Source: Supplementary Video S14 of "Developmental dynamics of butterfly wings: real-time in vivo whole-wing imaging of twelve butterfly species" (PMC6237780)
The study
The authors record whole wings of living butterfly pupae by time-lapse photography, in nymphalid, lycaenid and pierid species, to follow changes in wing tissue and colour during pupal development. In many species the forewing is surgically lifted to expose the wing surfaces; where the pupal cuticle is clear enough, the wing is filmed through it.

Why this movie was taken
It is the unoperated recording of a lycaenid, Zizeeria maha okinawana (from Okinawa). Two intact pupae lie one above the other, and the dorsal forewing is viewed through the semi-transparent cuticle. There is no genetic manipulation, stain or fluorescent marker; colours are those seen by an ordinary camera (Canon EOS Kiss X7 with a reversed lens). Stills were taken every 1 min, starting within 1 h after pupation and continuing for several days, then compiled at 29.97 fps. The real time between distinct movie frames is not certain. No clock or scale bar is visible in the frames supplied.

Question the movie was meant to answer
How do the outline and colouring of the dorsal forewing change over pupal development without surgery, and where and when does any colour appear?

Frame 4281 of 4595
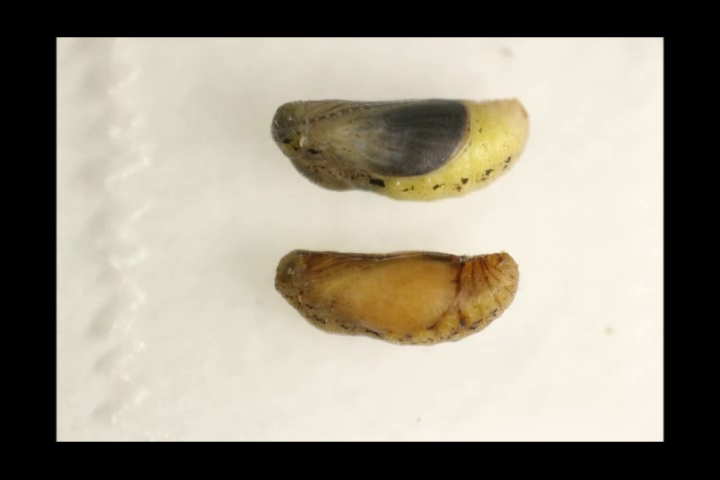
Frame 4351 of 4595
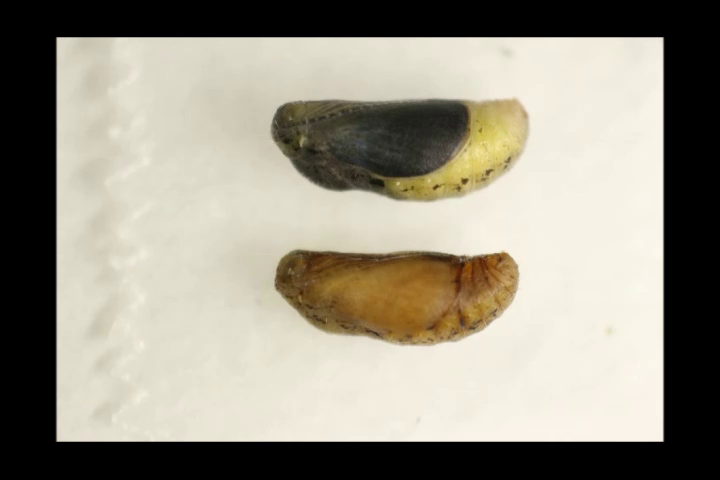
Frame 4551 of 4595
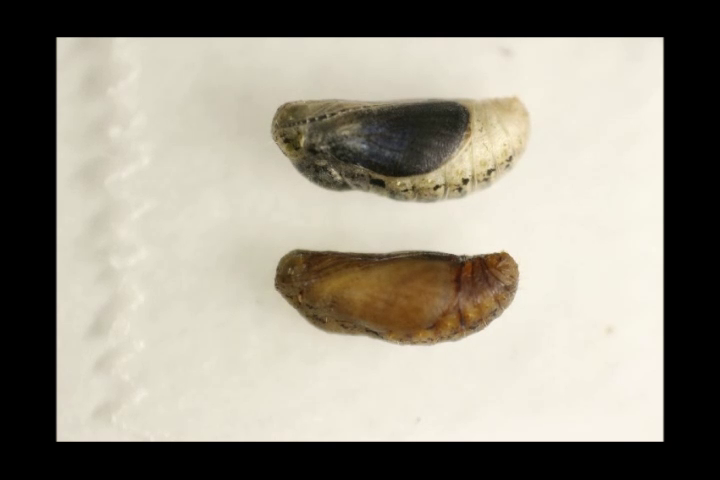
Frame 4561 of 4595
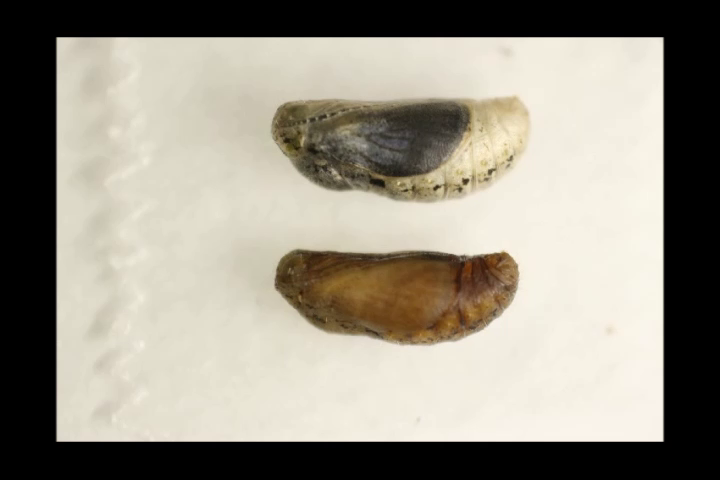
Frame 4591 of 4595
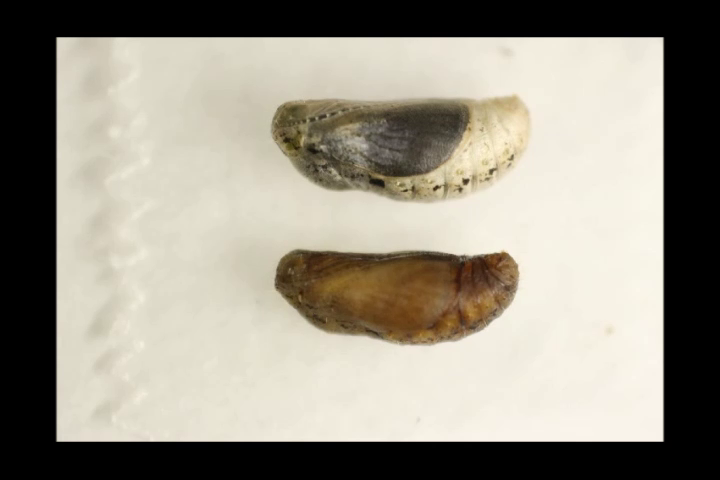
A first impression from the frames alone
Blue appears while the wing is probably still wet, then is muted as the silvery veil arrives. Frames: a bluish cast is present by 4328-4351, is strong in vein-bounded streaks at 4551, and turns grey at 4561-4591 as the veil spreads. Established: blue scale nanostructures of chitin and air usually weaken or shift in hue when fluid fills them. If the veil marks replacement of moulting fluid by air, the blue should have improved then. Inference: either the scale interiors held air before their surroundings did, or the early blue comes from short-wavelength scatter over new melanin, or the pale veil simply covers it. The movie does not settle whether this is the adult male blue.

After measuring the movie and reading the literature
Butterfly's wet blue wing pales before it emerges
In the pupa of a small blue butterfly the wing shows a dark blue for hours and then turns silvery within about an hour near the end of the recording; in both wings that could be checked, the wing sends back more blue light afterwards, not less, but so much other light is added that it looks paler.

What cannot be settled comes first: wetness, air, scale structure and sex were not measured, so the cause is inferred. S14 alone does not separate brightening blue scales from a pale layer above them.

The colour change is real. In the one upper pupa the middle of the forewing turns blue as melanin darkens it, faintly by frame 4337 and most strongly at about 4513-4545, between dark veins, while the distal margin stays black. It turns silvery grey between about 4545 and 4577. At roughly two minutes per frame (figure panel 9116 min against 4595 frames, an inference) this takes about an hour. Background and the lower pupa do not change, so the camera is not the cause.

'Muted' needs correcting. In 2 of 2 Z. maha blue dorsal surfaces, this forewing and an exposed hindwing in S12, the blue channel rises as the wing pales: 3.4-fold and 12-fold. Red rises more, so saturation falls. The blue is diluted, and the paradox behind the finding weakens.

Whether the blue component itself strengthens is clear in 1 of 2. In S12 excess over neutral rises about sevenfold while B/R relative to background falls from 2.1 to 1.4, and hairs, rings and veins sharpen, unlike a covering haze. In S14 the excess doubles against the black margin's current hue, but falls against background or the margin's earlier hue. Added light was only slightly bluer where the wing had been blue, and equally so at the never-blue base. These results leave room for a veil in S14.

Strong blue is absent from 3 of 3 other-species movies (Lycaena S15, S17; Pieris S19), which argues against general scatter over melanin, though S12's dark basal rim is mildly bluish.

Best reading: structural blue forms before fluid around and in the scales is replaced by air, which then gives the pale blue described for adult males, greyed in S14 by cuticle. Chitin in a watery fluid should still reflect weakly (expected from optics); complete loss was shown in index-matched oil in Junonia. A late pre-veil rise in blue of about 40% occurs in S14 as abdominal yellow fades, with the wing rim unchanged, and is not matched in S12.

The paper states that structural blue emerges at 8501-8551 min and pictures the silvery end state in Fig. 8. The remaining novelty is the measurement of dilution without loss of blue light in two wings: a modest, mostly expected extension.

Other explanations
(1) Pale veil from detaching cuticle or an air gap simply covers the blue. For: S14 black margin and abdomen pale too, S17 and S19 pale, and S14 blue excess falls with a bg or fixed reference. Also the base, not blue beforehand, gained light of the same hue as blue pixels (gain B/R 0.61 each). Against: sharpening and rising excess in S12. About 0.35 as main cause in S14; less in S12. (2) Short-wavelength scatter over melanin. Against: same-wing black margin and 3 of 3 other-species movies lack strong blue. For: S12's dark basal rim is mildly bluish (1.2-1.4 x bg) and the S15 upper tail reaches 1.19. About 0.15. (3) Scales air-filled before their surroundings (first reader). Neither excluded nor required. About 0.15. (4) Clearing of a yellow filter causes the late pre-veil blue rise: abdomen yellow fades then; against, the wing rim's hue and black B are flat. About 0.25 for that sub-phase. (5) Camera drift: excluded by bg and lower pupa.

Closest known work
Nearest: PMC6237780 (opened; source), which states that structural blue emerges and pictures the dark and silvery states. Left as new: only the measurement that blue light rises while saturation falls, in 2 of 2 surfaces. PMC8320941 (passages opened): same species and laboratory; adult pattern visible before eclosion; nothing returned on blue turning silvery. PMC11432280 (opened): adult males light blue dorsally, females dark brown with occasional blue. PMC7138606 (passages opened): Junonia blue is a lamina thin film, abolished in chitin-matched oil (nD 1.56); a lower-index fluid need not abolish it (inference). PMC6566255, PMC6308452 (abstracts only): vapour changes lycaenid blue reflectance. PMC5430924, PMC11106069, PMC3931798 (passages opened): structural colour or pigment timing; no wet-to-dry sequence in what I read.

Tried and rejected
White-balance or exposure drift (rejected). Loss of blue light (rejected in 2 of 2: B rises). Hue of the added light in S14 as proof of retained blue: only weak. Overall gain B/R is 0.61 in blue v 0.49 in black pixels and correlates with pre-veil B/R (Spearman 0.64), but gain-matched bins give 0.49 v 0.48, 0.60 v 0.49, 0.62 v 0.58, and non-blue areas gained similar hues (base 0.61, lower rim 0.57). The pre/post map correlation of 0.85 is partly built in and pixels are not independent. S19 blacks lie under yellow cuticle, so S15 (exposed) is the stronger control. S12 'black spot' boxes were contaminated by pale rings and not used as black.

